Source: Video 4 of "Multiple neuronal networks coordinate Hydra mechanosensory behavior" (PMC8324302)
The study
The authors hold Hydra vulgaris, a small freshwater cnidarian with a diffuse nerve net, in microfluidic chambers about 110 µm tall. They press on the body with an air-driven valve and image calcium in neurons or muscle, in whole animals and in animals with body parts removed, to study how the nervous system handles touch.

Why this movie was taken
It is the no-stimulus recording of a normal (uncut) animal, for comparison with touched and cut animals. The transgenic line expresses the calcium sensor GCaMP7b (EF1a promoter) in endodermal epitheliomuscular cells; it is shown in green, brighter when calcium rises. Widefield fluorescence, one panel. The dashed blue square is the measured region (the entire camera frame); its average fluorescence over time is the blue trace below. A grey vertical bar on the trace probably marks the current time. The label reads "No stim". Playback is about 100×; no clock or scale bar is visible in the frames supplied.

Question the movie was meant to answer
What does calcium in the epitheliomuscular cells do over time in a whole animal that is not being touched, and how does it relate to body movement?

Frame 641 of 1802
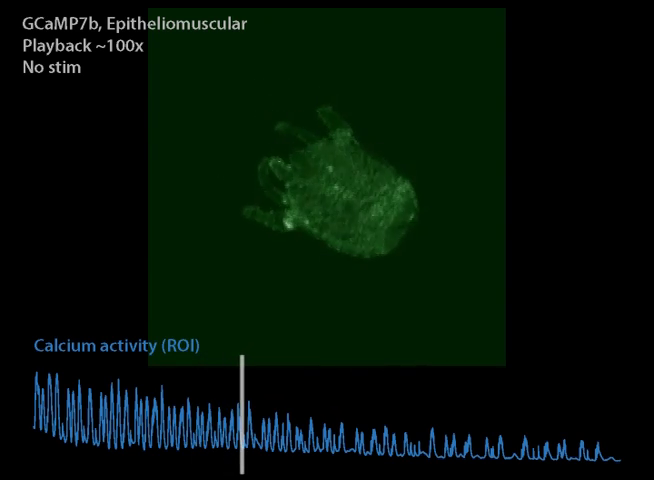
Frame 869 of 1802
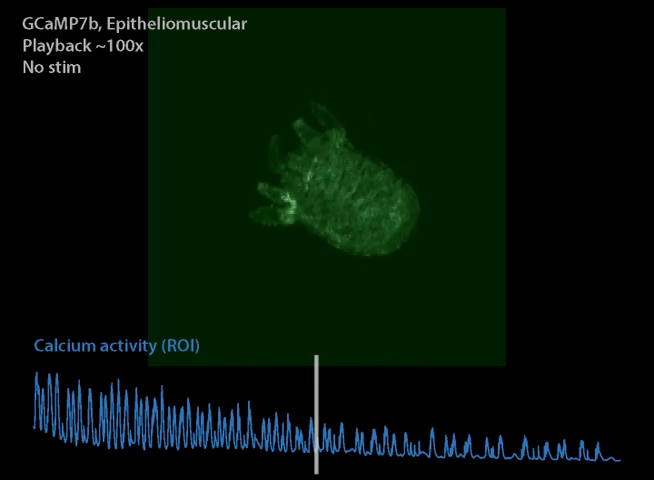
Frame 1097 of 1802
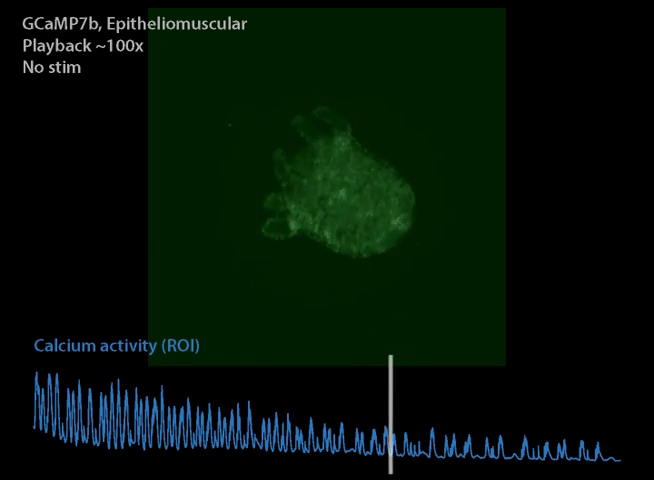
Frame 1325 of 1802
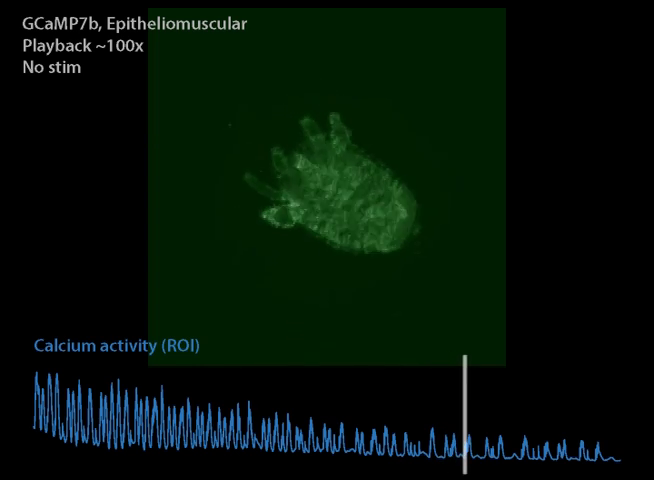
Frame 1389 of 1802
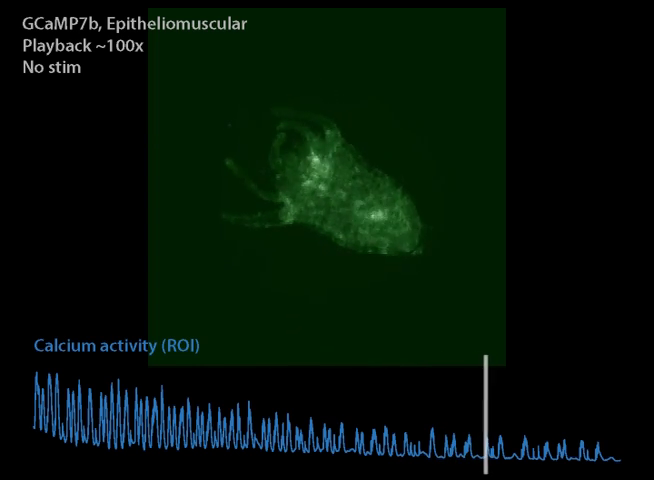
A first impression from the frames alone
Contracted tentacles change from thin stubs to inflated sacs in the middle of the recording. Seen: in early pulses (frames 52, 241, 261) tentacles shorten to narrow stubs. From about frame 669 to 1441 the same region holds a swollen tentacle with a bright wall around a dim lumen, often also when the column is quiet (772, 926, 978, 1029). Near the end it is mostly narrower or tapered again (1492, 1646). Established: tentacles are hollow and open to the gut, and freshwater Hydra takes up water osmotically and expels gut fluid through the mouth. Inference: gut fluid pressure or its distribution shifts over the recording, or one tentacle traps fluid, while pulses become rarer. The notes explain single swellings by displaced fluid, but not the onset, persistence and reversal.

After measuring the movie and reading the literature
A Hydra tentacle balloons, then partly slims
During a 100-minute recording of an untouched Hydra squeezed in a thin chamber, one tentacle that first shortened to a narrow stub began, on and off, to shorten into a wide, hollow-looking sac and later became mostly narrower; by eye, two of three other animals from the study also had swollen tentacles, but the cause was not tested.

What cannot be shown comes first. No dye, depth view, osmolarity change, low-light control or unconfined animal is available, so the cause of the swelling is untested.

What is seen concerns one tentacle of one untouched animal. Hydra tentacles are hollow and open into the gut (established). The tentacle nearest the lower flank first shortens into a narrow stub. From about frame 665 it repeatedly shortens into a rounded sac with a bright wall and dim centre. Line scans give 10-14 px in 6 of 6 earlier frames, and more than 14 px in 10 of 11 usable frames from 681 to 1481 (16-24 px; frame 1321 is 12), then 12-14 px in three late frames. Every-frame outlines agree: the upper width rises from 14.6 px to 20-21 px and falls to 17.0 px. Widths at contraction peaks do not show the later part of this, but there the outline visibly clips the sac. The brightest frames hold the narrowest stubs, so glare is not the cause, and at the inferred scale the sac is wider than the chamber is tall.

The first account needs correcting. Widening began gradually before the stated onset, the tentacle still tapers at 721, 921 and 1389, and sacs recur at 1517 and probably 1761.

By eye, 2 of 3 other muscle-line animals also have swollen tentacles, and the third does not. Both stimulated animals swell, and one of two unstimulated ones, so touch was not needed in the main animal, but four animals cannot separate touch, cutting and chance. In one of the three animals with swelling, a swollen tentacle breaks into debris.

The best guess is fluid swelling in flattened, illuminated tissue (about 50%). Column area rises about 12% and detected pulses fall from 13-14 to 6 per 300 frames, in line with published water uptake and voiding. Against this, most of the area gain precedes the sac, and area is largest and pulses rarest at the end, when the tentacle is narrower. Width follows column length (rho 0.61) better than area (rho 0.26). A sealed base is poorly supported, since base calcium was high before sacs formed. Tissue stress is a serious rival: reversible tentacle budding is a known early toxicity sign, though at the tip.

The source passages searched do not mention it; Figure 3a shows bulbous tentacles without comment. The observation is real, probably a further case of known swelling or stress responses, and mainly a caution for long confined recordings.

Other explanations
1) OSMOTIC LOAD from rarer contractions, as sole cause: 20%. For: detected pulses fall from 13-14 to 6 per 300 frames; Hydra swells with water and contracts to void it. Against: pulses are rarest and column area largest at the end, when the tentacle has narrowed; one tentacle is affected far more than the others. The pulse count used a fixed prominence on a bleaching signal and may undercount late pulses.

2) ONE TENTACLE TRAPS FLUID behind a tight base: 10%. For: bright base at 977, 1441, 1517; base/column brightness correlates with width in frames 641-1440, rho 0.39. Against: the base ratio was already 0.76 at frames 301-640, before sacs, then 0.73 and 0.51 during them; the tentacle lengthens within the sac period, so no continuous seal. The base window is fixed in space, so tissue movement confounds it.

3) TISSUE DAMAGE ('clubbed' or budded tentacles) without special fluid load: 15%. For: disintegration after swelling in 1 of 3 animals; budding is described as reversible. Against: published swelling is at the tip; here the whole short tentacle is wide, and it is not lost.

4) TURNING, focus, contrast: under 5%. Against: brightest frames narrowest; width above chamber height at inferred scale; sharp wall.

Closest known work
Nearest opened: PMC11728654 (passages): stressed Hydra tentacles form a button or bud at the tip and retract, reversibly, before the body disintegrates. Same: reversible swelling and shortening. Differs: chemical stress, tip only.

PMC7452734 (passages): Hydra accumulates water in its gut, swells and contracts to void it. Same: fluid load tied to contraction rate. Differs: column width; nothing on tentacle width in the passages read.

PMC6355396 (passages): clubbed tentacle tips from 6 h of ZnO exposure.

Abstracts only: PMC8664257 (osmotic inflation of regenerating spheroids), PMC10396340 (contractions and external fluid transport).

What is left as new: a repeated, partly reversible widening of a whole shortened tentacle within 100 min in one confined animal, without added toxicant.

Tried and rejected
Fixed-cut and opened-column segmentation at pulse peaks clips the sac and sometimes joins neighbours; peak widths are reported but not relied on. Pseudo-volume was rejected for truncation. Base sealing did not match sac onset. Osmotic load alone did not match the late narrowing. Line scans at 1081, 1121 and 1521 discarded. Mouth opening was not examined systematically. Tentacle widths in the other movies were not measured.

